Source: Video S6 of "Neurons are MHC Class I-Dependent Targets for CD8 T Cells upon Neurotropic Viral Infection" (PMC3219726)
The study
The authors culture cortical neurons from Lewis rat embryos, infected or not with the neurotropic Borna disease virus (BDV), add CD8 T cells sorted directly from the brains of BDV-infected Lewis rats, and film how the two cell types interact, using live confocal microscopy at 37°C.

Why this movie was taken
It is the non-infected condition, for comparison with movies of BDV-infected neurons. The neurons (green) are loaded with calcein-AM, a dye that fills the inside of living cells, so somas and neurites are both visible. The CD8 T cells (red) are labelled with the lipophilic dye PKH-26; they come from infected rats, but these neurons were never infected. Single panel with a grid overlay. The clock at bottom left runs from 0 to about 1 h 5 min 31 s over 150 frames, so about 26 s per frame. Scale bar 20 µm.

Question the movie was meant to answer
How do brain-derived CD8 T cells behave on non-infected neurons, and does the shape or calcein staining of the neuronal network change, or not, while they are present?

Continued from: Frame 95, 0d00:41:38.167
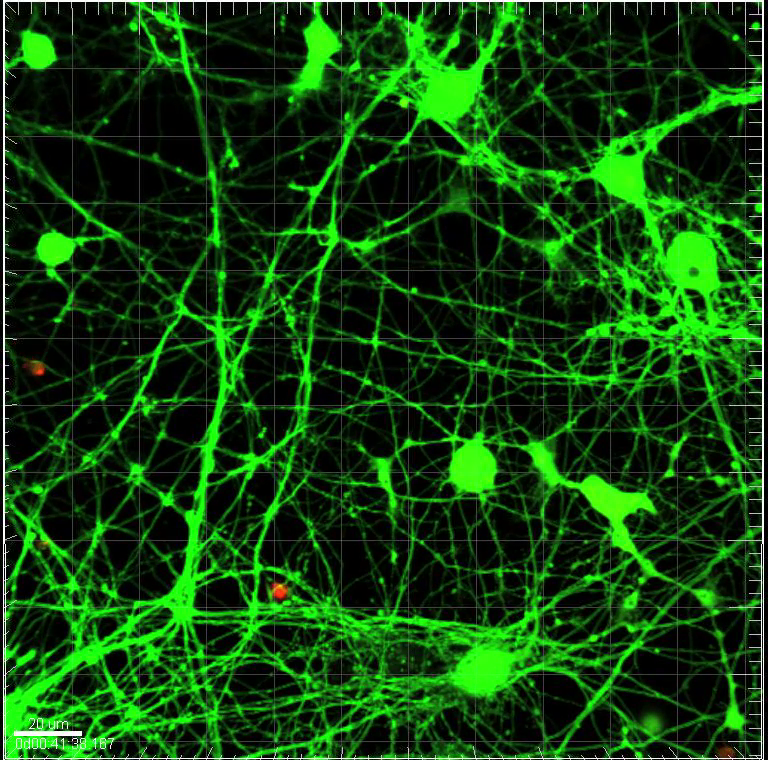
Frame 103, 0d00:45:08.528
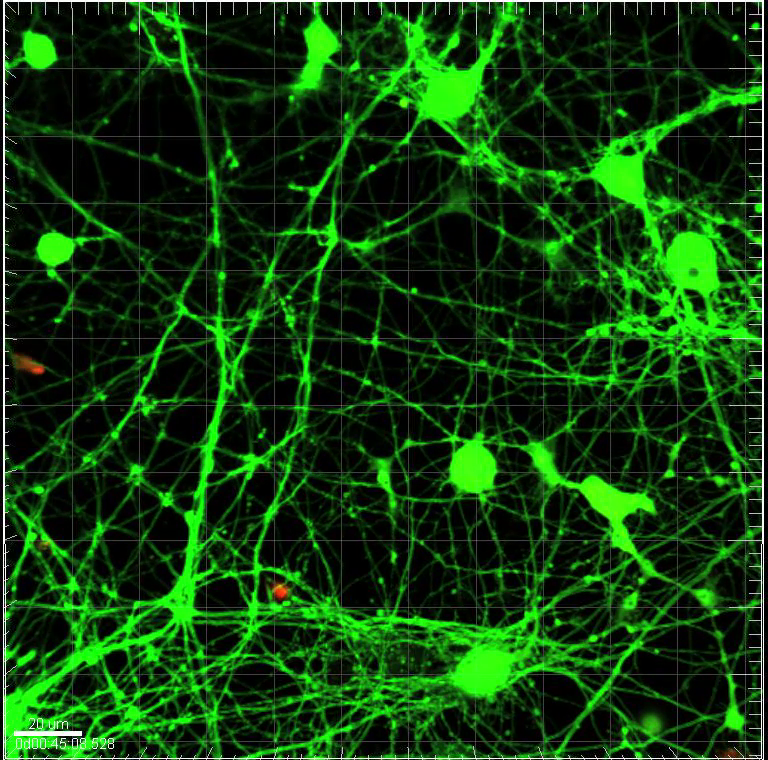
The first T cell stays tethered by its bright tip and goes through another round of probing. It remains compact for a little over a minute, then pushes out a dim, broad lobe within about half a minute. The lobe bends to one side, partly draws back and lengthens again, leaving the cell about 9 µm long while the tip moves no more than about 1 µm. The PKH-26-bright tip sits against a fine neurite that crosses its site, so adhesion there is probably the anchor now that the strand from the soma is only a trace. Actin and myosin probably reshape the free body, and the lobe's dimness suggests that it lies partly out of focus. Such persistent tethering without arrest of the whole cell still argues for weak engagement rather than a settled synapse.

The second T cell stays beneath the arching neurite with only slight changes in outline. After this long stay, that neurite remains continuous, and somas and bundles keep their calcein and shape. The faded strand is the only visible neuronal change near either T cell, and it does not spread.

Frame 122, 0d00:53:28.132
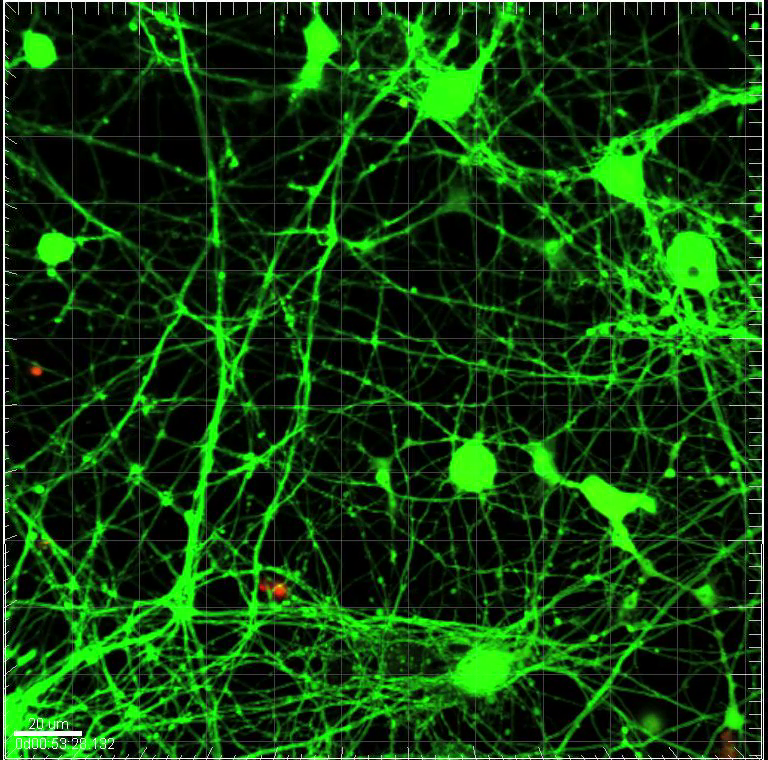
The first T cell keeps its grip but stops visibly probing. Its broad lobe fades and shortens over about the first minute and is gone by the second, leaving a PKH-26 spot about 3 µm across that stays put for the remaining six minutes. The body has probably risen out of plane again, since it reappeared after a similar phase. However, the longer it stays hidden, the more plausible it becomes that the cell crawled off and left a membrane remnant stuck to the neurite.

The second T cell stays compact beneath the arching neurite for most of the interval. Near the end, a small labelled lobe appears about 5 µm to its side, toward the neighbouring neurite, probably a new actin-driven protrusion, although a separate fragment is possible. It is therefore not fully resting. A dim labelled cell at the lower-right edge also reaches toward a small calcein-filled cell body.

The strand that ran from below the left-hand soma to the first T cell now ends in a blunt, calcein-bright stub at its old bead, and the gap beyond it is dark. The pulled-out part has thus detached and retracted, broken, or become too thin to detect. The stub keeps its dye, so the neuron has not leaked. Somas and the other neurites at these contacts keep their calcein and shape.

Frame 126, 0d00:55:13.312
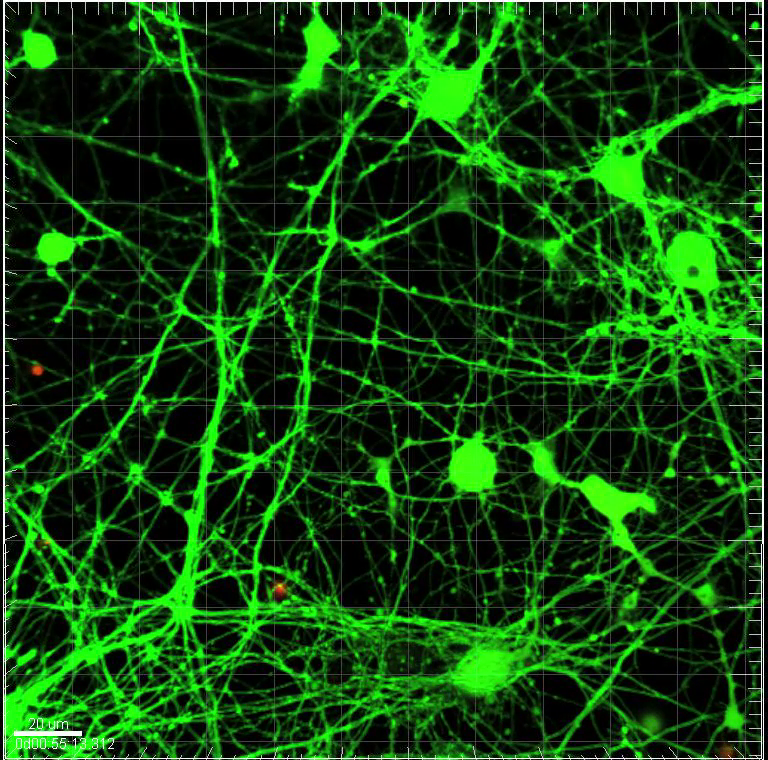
The second T cell withdraws the side lobe it had just extended but keeps its place beneath the arching neurite. Lobe and main body both lose PKH-26 signal within about 26 seconds, then the lobe fades further and is gone by the end, leaving a body about 4-5 µm across. The surrounding neurites stay equally sharp, so the T cell itself has probably drawn up out of the optical section while retracting. The lobe's short life fits a failed actin-driven probe better than a lasting extension toward the neighbouring neurite, although a fragment drifting away remains possible. This is not the sustained spreading expected of a stable synapse.

The labelled cell at the lower-right edge also pulls back from the small calcein-filled cell body, which keeps its dye. The first T cell's small spot stays fixed, so whether it is an anchored cell or a membrane remnant remains open. Neurites and somas show no new beading or calcein loss.

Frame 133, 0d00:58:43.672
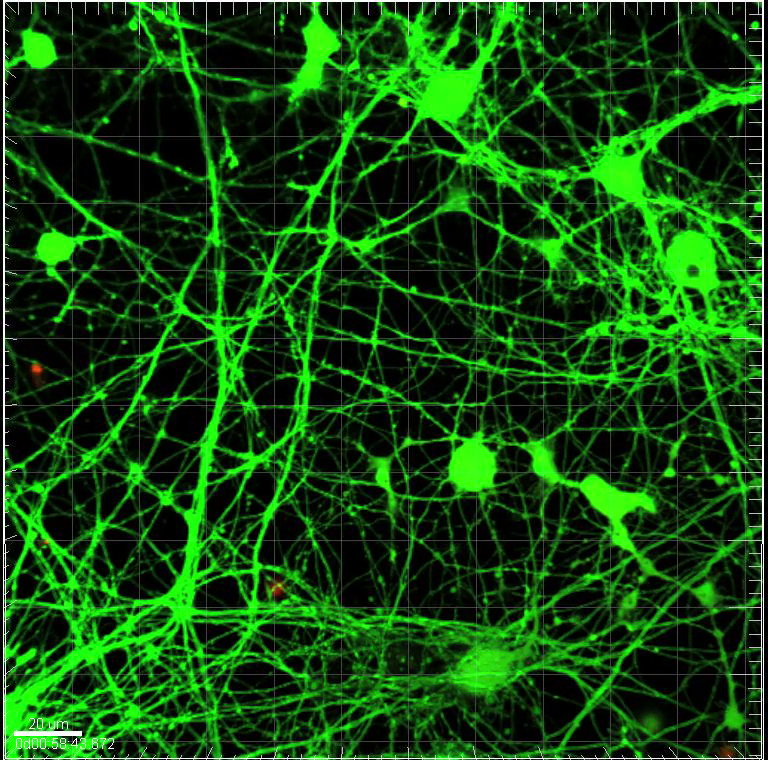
The first T cell shows life again after its long quiet phase. Early in the interval a short, dim lobe appears beside its bright PKH-26 tip, lengthens the visible cell from about 3 to 5 µm for roughly a minute and a half, then withdraws. The tip itself stays in place. Renewed probing around an adhesive end fits this better than a dead membrane remnant, although a body dipping in and out of focus would look similar.

The second T cell holds its place beneath the arching neurite, now more than 30 minutes after arriving, but does not settle into a fixed shape. Its body becomes fuller and brighter about two minutes into the interval. It then dims within roughly half a minute, leaving a patchy signal with the crossing neurites showing through, while its centre shifts only about 1 µm. Those neurites stay sharp, so the T cell is probably flexing into and out of the optical section rather than losing dye. Weak adhesion at the neurite crossing would explain a cell that stays without spreading.

The crossing neurites remain continuous. The large lower soma dims somewhat while the fine mat sharpens, as expected when the focal plane moves deeper, so this long contact has not visibly breached neuronal membranes. Slower, cytokine-driven effects could still escape this readout.

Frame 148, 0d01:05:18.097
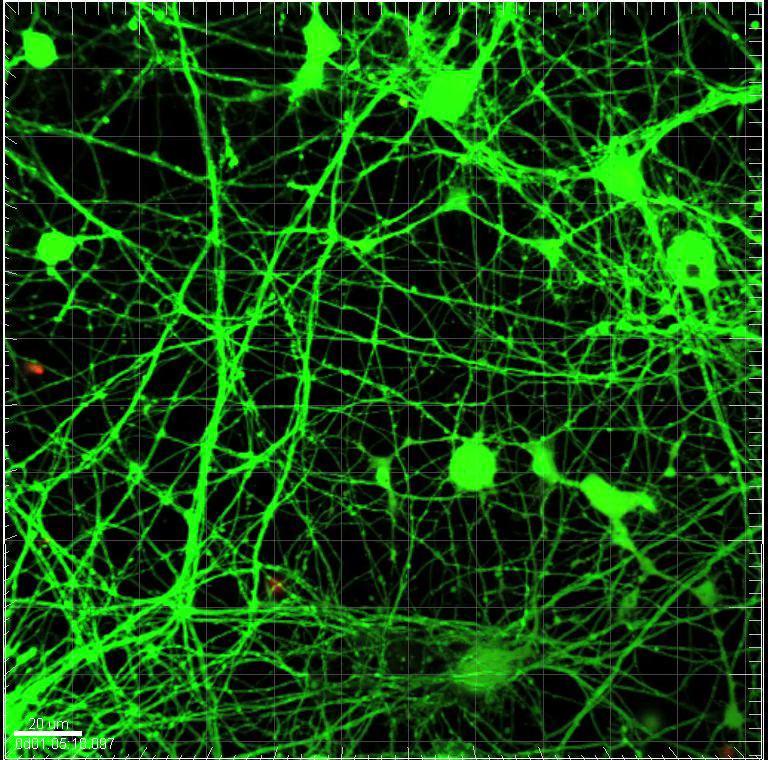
The first T cell appears to be alive and still tethered. Its PKH-26 spot stays compact for about four minutes, then extends to about 5 µm with a dimmer lobe to one side, draws back, and extends again by the end, while the bright tip moves no more than about 1 µm. Repeated actin-driven probing around an adhesive end is likely, although part of the body may simply be re-entering the focal plane.

The second T cell remains a dim, patchy body at the neurite crossing beneath the arching neurite, neither migrating nor spreading as a stable synapse would.

The fine mat near the first T cell is sharp again, yet the pulled-out strand has not reappeared beyond its stub, so its loss is real and not a matter of focus. The other neurites around both contacts keep their shape and calcein. The large lower soma dims by about a fifth while a small upper cell body brightens, so a focus tilt is likelier than leakage. After 65 minutes the loss stays confined to that one strand, with no spreading beading or other visible network injury; subtler functional effects remain untested.

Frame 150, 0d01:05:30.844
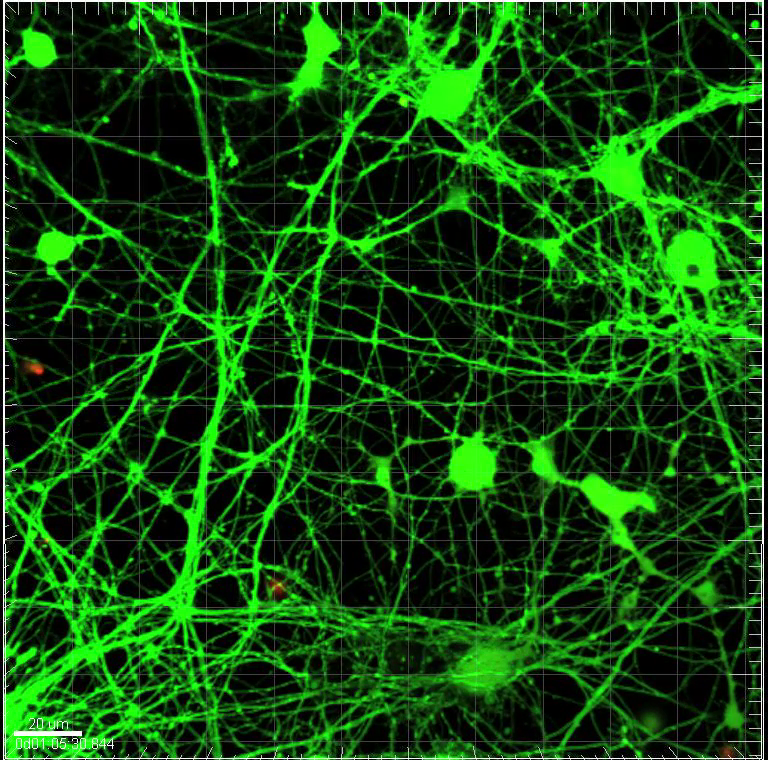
The system is essentially unchanged over these last 13 seconds. Both T cells hold their sites: the first keeps its bright PKH-26 end and dim side lobe, and the second stays a patchy body at the neurite crossing. This interval is too short to tell a pause from stable attachment.

The neurons keep their outlines and connections. A group of somas right of centre dims and regains its calcein signal within seconds, while the small upper cell body loses much of its recent brightening. Leaked calcein could not return that fast, so these are focus or detection fluctuations, which supports the earlier reading against membrane damage.

Over the whole movie, the two T cells probe and linger without clear synaptic spreading, and the non-infected network stays calcein-filled and continuous except for the one thin strand that the first T cell pulled out and that later vanished. Lack of viral antigen would explain the absence of wider injury, but with so few contacts, about an hour of filming and no synapse marker, the movie alone cannot prove it or exclude slower effects.

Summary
Brain-derived CD8 T cells crawl by actin protrusion and actomyosin contraction while sampling cell surfaces. Without a viral peptide on MHC class I, their receptors should get little stop signal. Calcein retained in the neurons reports sealed membranes. The first T cell probed near the left-hand soma (0–4 min), crawled about 14 µm to a process beneath it (by 11:24), then stayed tethered by one end while its body extended and retracted (13–17 min). It then moved another 11 µm, drawing neurite out into a thin strand (by 21:28), and remained at that site until the end, often as only a small PKH-26 spot. The second T cell travelled about 26 µm along a neurite bundle (17–23 min), stopped beneath an arching neurite, and stayed with small shape changes and brief side lobes (about 35 min and 53:28). Somas and bundles kept their shape and most of their calcein. Slow dimming and sudden sharpening of the fine mat followed focus changes.

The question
The T cells first migrate, then linger at neurites and keep reshaping, without clear synaptic spreading. The neuronal network keeps its shape and calcein: at 0:00, 28:03 and 1:05:31, when the mat is comparably sharp, the same somas and thick processes are present and small swellings are no more numerous. In the companion movie with infected neurons (Video S7), round calcein beads spread through the network from about 27–32 min; nothing like that happens here. One local exception is the strand pulled out by the first T cell: continuous at 28:03, clearly thinner at 36:22, barely visible by 41:38, and absent at 53:28 and 1:05:31 although the neighbouring mat is sharp again. The movie answers the network part clearly for this hour, and T cell behaviour only partly, with two well-followed cells. In the low-magnification movie of non-infected neurons (Video S1), some labelled cells travel over 100 µm while others barely move, so these two should not be taken as typical.

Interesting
1. The strand lengthened as the T cell moved (about 19–21 min) and later lost the part beyond its bead, leaving a calcein-bright stub. The T cell probably pulled out a neurite that then let go and retracted or snapped; local damage is possible. I am confident of the loss, not of the cause. Z-stacks with a neuronal membrane marker, with and without integrin blockade, could test this.

2. Both T cells stay over 30 minutes at neurites that should lack viral antigen. In another culture system, most bead-activated CD8 T cells also became stationary on contacting cortical neurons, one remaining at a dendrite for about 20 minutes (PMC9960285), so a long stay alone need not mean recognition of a viral peptide. Integrin adhesion is one explanation. I am confident of the long stay, but not of the mechanism. Calcium imaging, LFA-1 or MHC class I blockade, and naive T cells would help.

3. The right-hand soma contains a calcein-poor spot that is small at 0:00, disappears as the fine mat goes out of focus (by 17 min), returns with refocusing at 28 min, then shrinks and enlarges again in step with focus. It is therefore most likely a fixed nucleolus or vacuole cut at different depths, not an enlarging vacuole that would signal stress. I am fairly confident of the focus effect, not of its identity. Z-stacks with nuclear and lysosomal dyes would identify it.

